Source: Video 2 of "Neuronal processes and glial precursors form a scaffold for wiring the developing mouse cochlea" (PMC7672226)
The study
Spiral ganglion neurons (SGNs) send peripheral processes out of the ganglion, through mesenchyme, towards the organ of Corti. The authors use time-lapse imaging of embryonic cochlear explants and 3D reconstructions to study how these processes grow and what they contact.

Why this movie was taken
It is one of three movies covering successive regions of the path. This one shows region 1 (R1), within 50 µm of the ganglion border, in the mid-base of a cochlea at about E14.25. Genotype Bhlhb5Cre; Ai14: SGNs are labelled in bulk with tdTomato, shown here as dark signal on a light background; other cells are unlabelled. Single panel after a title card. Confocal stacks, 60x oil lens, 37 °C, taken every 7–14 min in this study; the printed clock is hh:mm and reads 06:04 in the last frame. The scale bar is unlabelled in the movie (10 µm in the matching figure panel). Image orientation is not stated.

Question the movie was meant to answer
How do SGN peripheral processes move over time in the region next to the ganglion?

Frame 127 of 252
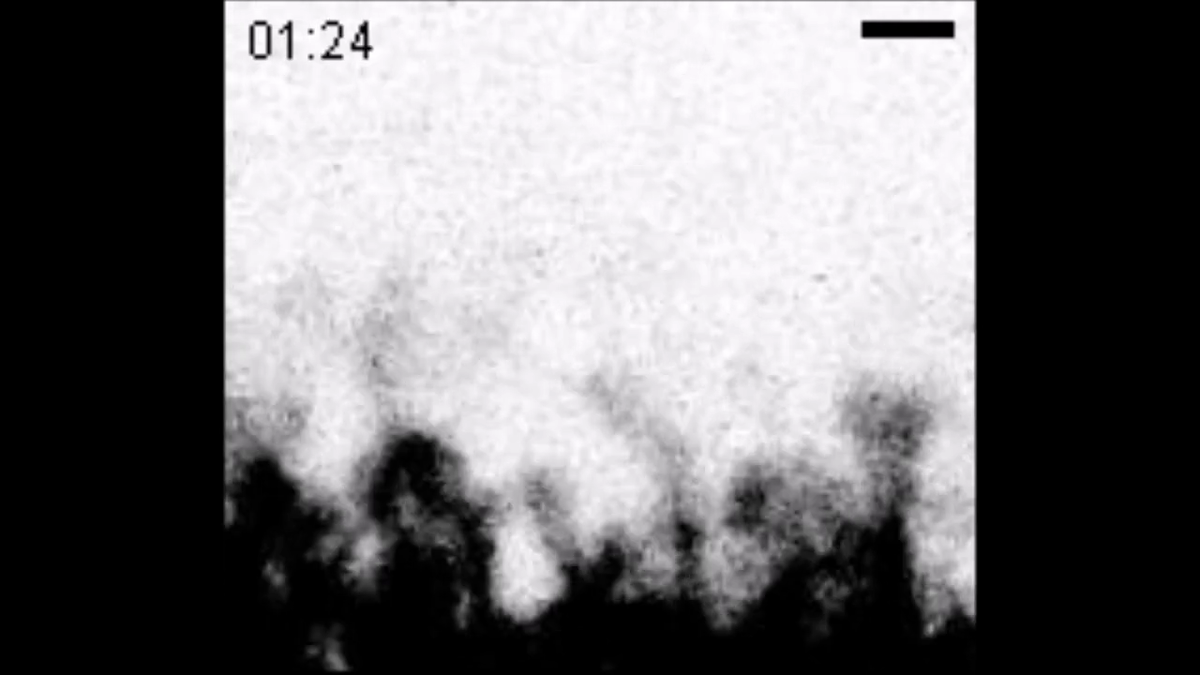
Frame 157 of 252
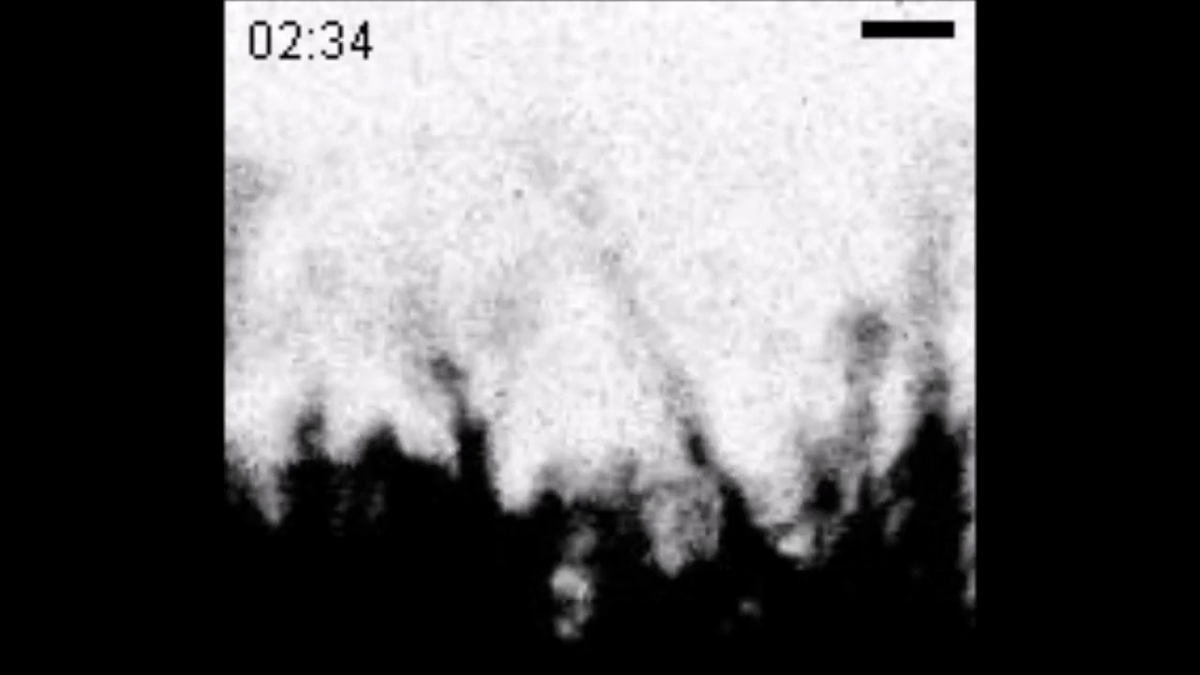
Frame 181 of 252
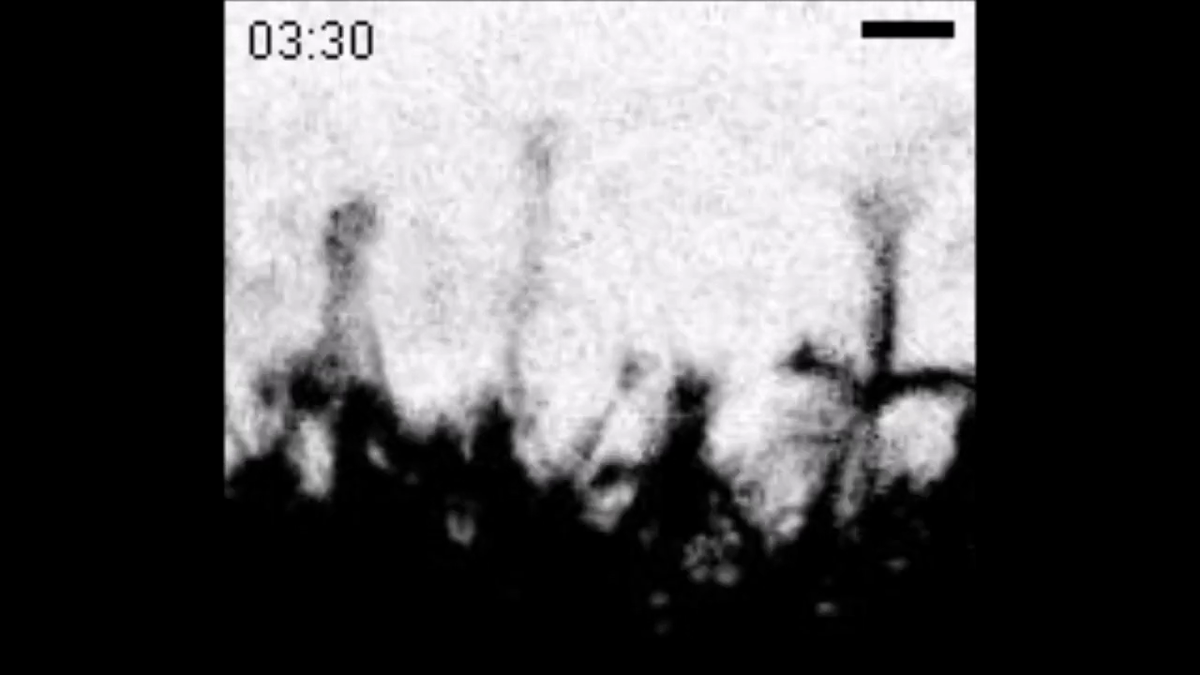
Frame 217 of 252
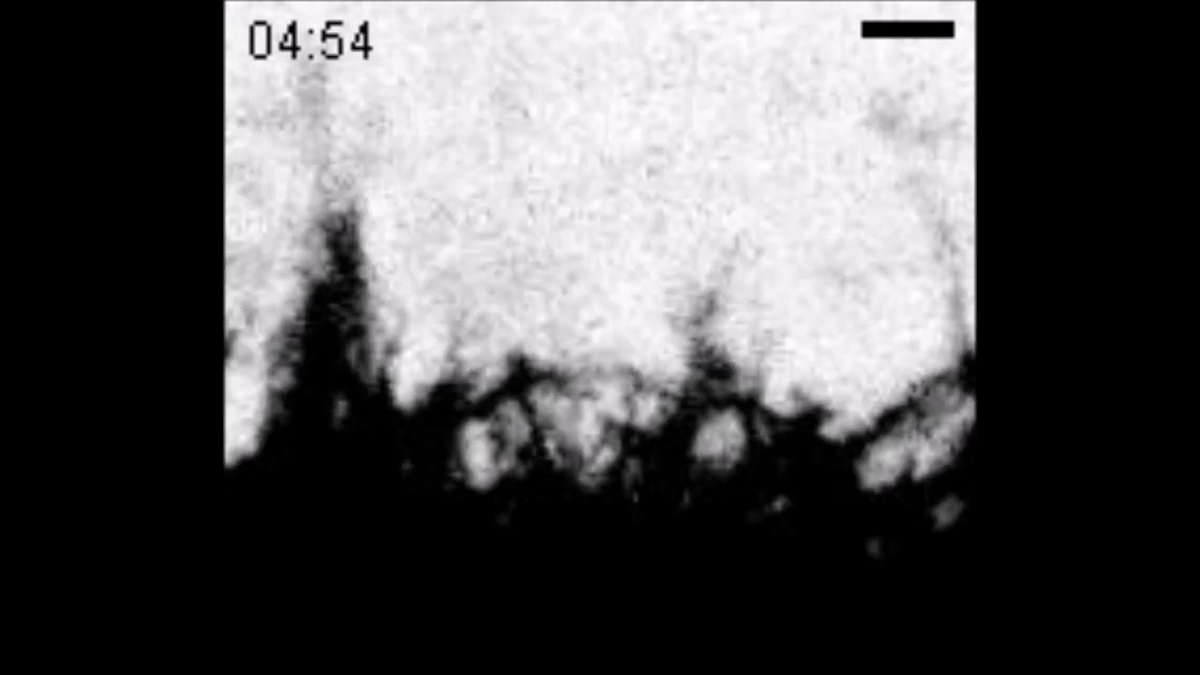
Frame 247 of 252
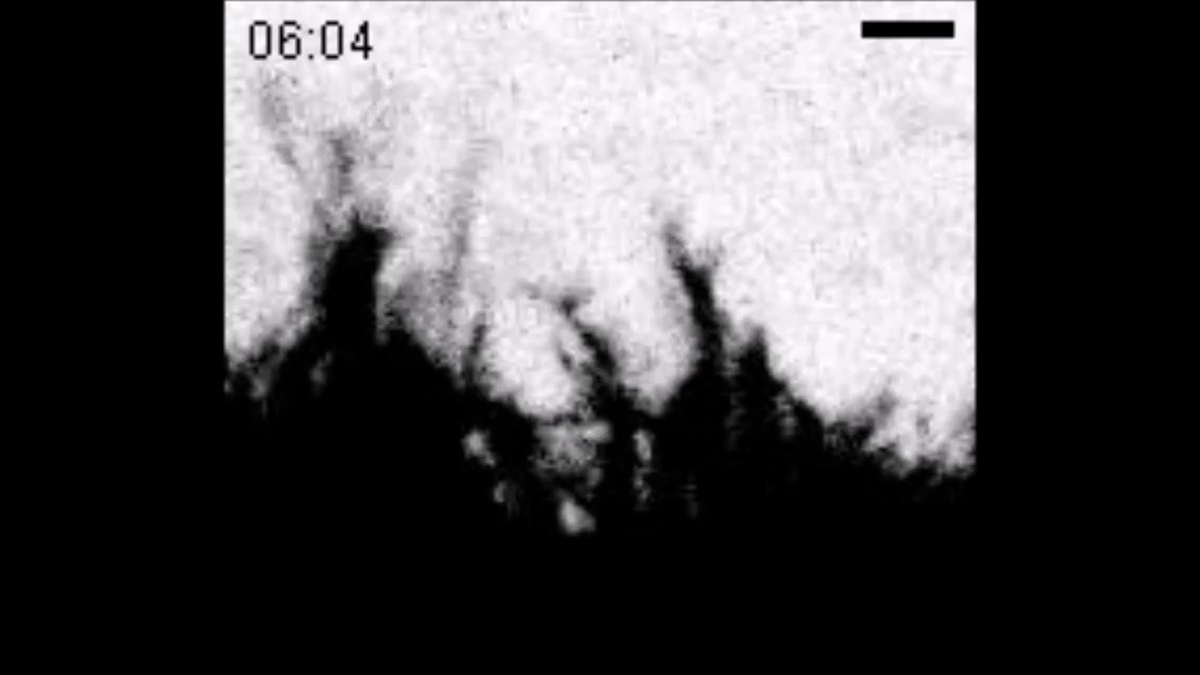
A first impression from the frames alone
Neurites repeatedly run parallel to the border just beyond the cell bodies, as if along a circumferential track. Seen: a thick lateral neurite runs along the border from 03:16, crosses a radial shaft, and joins a neighbour in a bridge by 04:12. From 04:54 to 05:36 a second stretch of border is spanned in the same way. Both lie at the outer rim of the unlabelled gaps. Established: olivocochlear efferents travel spirally in the intraganglionic spiral bundle, near the peripheral side of the ganglion. Inference: these could be misrouted or side-branching SGN neurites following a tangential substrate at the ganglion-mesenchyme boundary. Less likely, they could be labelled efferent axons, if this Cre line reaches those neurons. The two stretches may also be one neurite. A process aimed at the organ of Corti is expected to run radially, so recurrence in one layer is worth explaining.

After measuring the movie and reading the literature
Neurites running sideways along the ganglion edge
In one explant of the embryonic hearing ganglion, one or two nerve fibres run sideways along the ganglion's edge instead of outwards; the paper's own figures show early fibres of the same neurons doing this, though the passages read never name it.

What could not be tested comes first. The movie is a flattened view with everything labelled, so the cell body of the sideways neurite, its depth, what it grows on, and whether sideways growth exceeds chance are all unknown. No staining or angle table was supplied.

What is seen: spiral ganglion neurons should send processes outwards to the organ of Corti, yet in this one explant one or two processes run along the ganglion edge. A validated line filter finds a sideways run in 9 of 13 timepoints from 03:16 and in 0 of 12 between 00:28 and 03:02, the longest about 22 µm. It is not drift. But loops at the first two timepoints score even higher for sideways signal, so this is not an event that begins at 03:16, and the runs lie anywhere from 3 to 19 µm beyond the saturated edge, so a single layer is not shown.

The first reader counted two stretches. The left end moves from the right flank at 03:16 to mid-field by 05:08, about 0.33 µm/min over selected points, near the paper's speeds. That favours one growing neurite. Against it, the end does not advance from 03:44 to 04:12 and the right-hand part vanishes by 04:40. I give one neurite 55%. Either way, 'repeatedly' is not established. Crossings may be overlaps in depth.

Identity is inferred. In fixed E14.5 tissue with few labelled neurons, thin processes run nearly horizontally beyond the border cell bodies and are traced to border and middle ganglion neurons (Fig. 2b, b'); I did not count them. Traced neurons in Supp. Fig. 1 and Movie 1 have lateral arms. One of 10 example R1 tracks runs along the border; nine do not (Fig. 3b). Fig. 3g prints this neurite, mirrored and unmarked. So sideways processes are not confined to cultured tissue, and an efferent axon is unlikely, though not excluded.

The paper reports the behaviour as tortuous, undirected growth of border neurons without naming the direction. A circumferential track remains a guess: a glial shell is suggested and the mesenchyme is described as repulsive, but neither was imaged with this neurite. The R2 movie has little sideways signal (2.4%) but not none, with different density and exposure.

Verdict: observation confirmed in one explant; ganglion neuron process likely; repetition, contact and track unproven; already visible in the source figures. Measuring segment angle against distance from the border in the authors' 151 traced neurons would decide whether sideways growth is preferred.

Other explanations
1. A preferred circumferential track (glial shell, matrix or mesenchymal barrier) as an added cause: about 20%. For: similar lateral processes here and in Fig. 2b; the paper says intensely GFP+ glia seem to form a shell round the ganglion. Against: no substrate imaged with this neurite; 9 of 10 example R1 tracks in Fig. 3b do not run along the border, and R1 tracks fan to many angles; distance from the edge varies 3-19 µm.
2. Two or more independent lateral neurites: about 45%. For: no advance from 03:44 to 04:12, crossing processes at 04:26-04:40, loss of the right-hand part. Against: ordered leftward shift overall.
3. Labelled olivocochlear efferent: about 7%. For: established spiral course inside the ganglion; Cre expression in efferents not excluded, and no staining exists. Against: sparse Neurog1CreERT2 tracings show like processes arising from SGN bodies.
4. Fibres at different depths flattened together: likely enough for the apparent crossings and 'bridge' that contact is unproven (stacks 50-100 µm, steps 2-5 µm). It could also join separate pieces into one apparent line.
5. Drift, splice or display artefact making the line: under 3%. Shifts are small and the line persists.

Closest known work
PMC7672226 (source; opened): same cells, age and region, with border-parallel processes in fixed E14.5 tissue (Fig. 2b), one such track (Fig. 3b) and this very neurite in print (Fig. 3g). Left as new: only that the direction is named and measured in one explant; the paper scores tortuosity. No other paper was opened. Searches on efferents, misrouted or tangential SGN neurites, Bhlhb5 and Pou3f4/EphA4 returned no title or opening that describes it; they reach only openly licensed papers. Seen but not opened: PMC5570324 (Prickle1 and apical SGN outgrowth) and PMC10996694 (efferent synapses on type II SGNs).

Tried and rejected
A first Hessian angle measure used a wrong angle convention and picked radial shafts; discarded and replaced by a filter bank validated on synthetic lines. The filter misses lines visible by eye at 03:16, 04:54 and 05:22, so a zero from it is not proof of absence, which also limits the 0 of 12 earlier. Matching Fig. 3b's background to mirrored frames gave no secure match. My earlier figures of 3-14 µm beyond the edge and 65% for one neurite were too favourable and are corrected here to 3-19 µm and 55%.

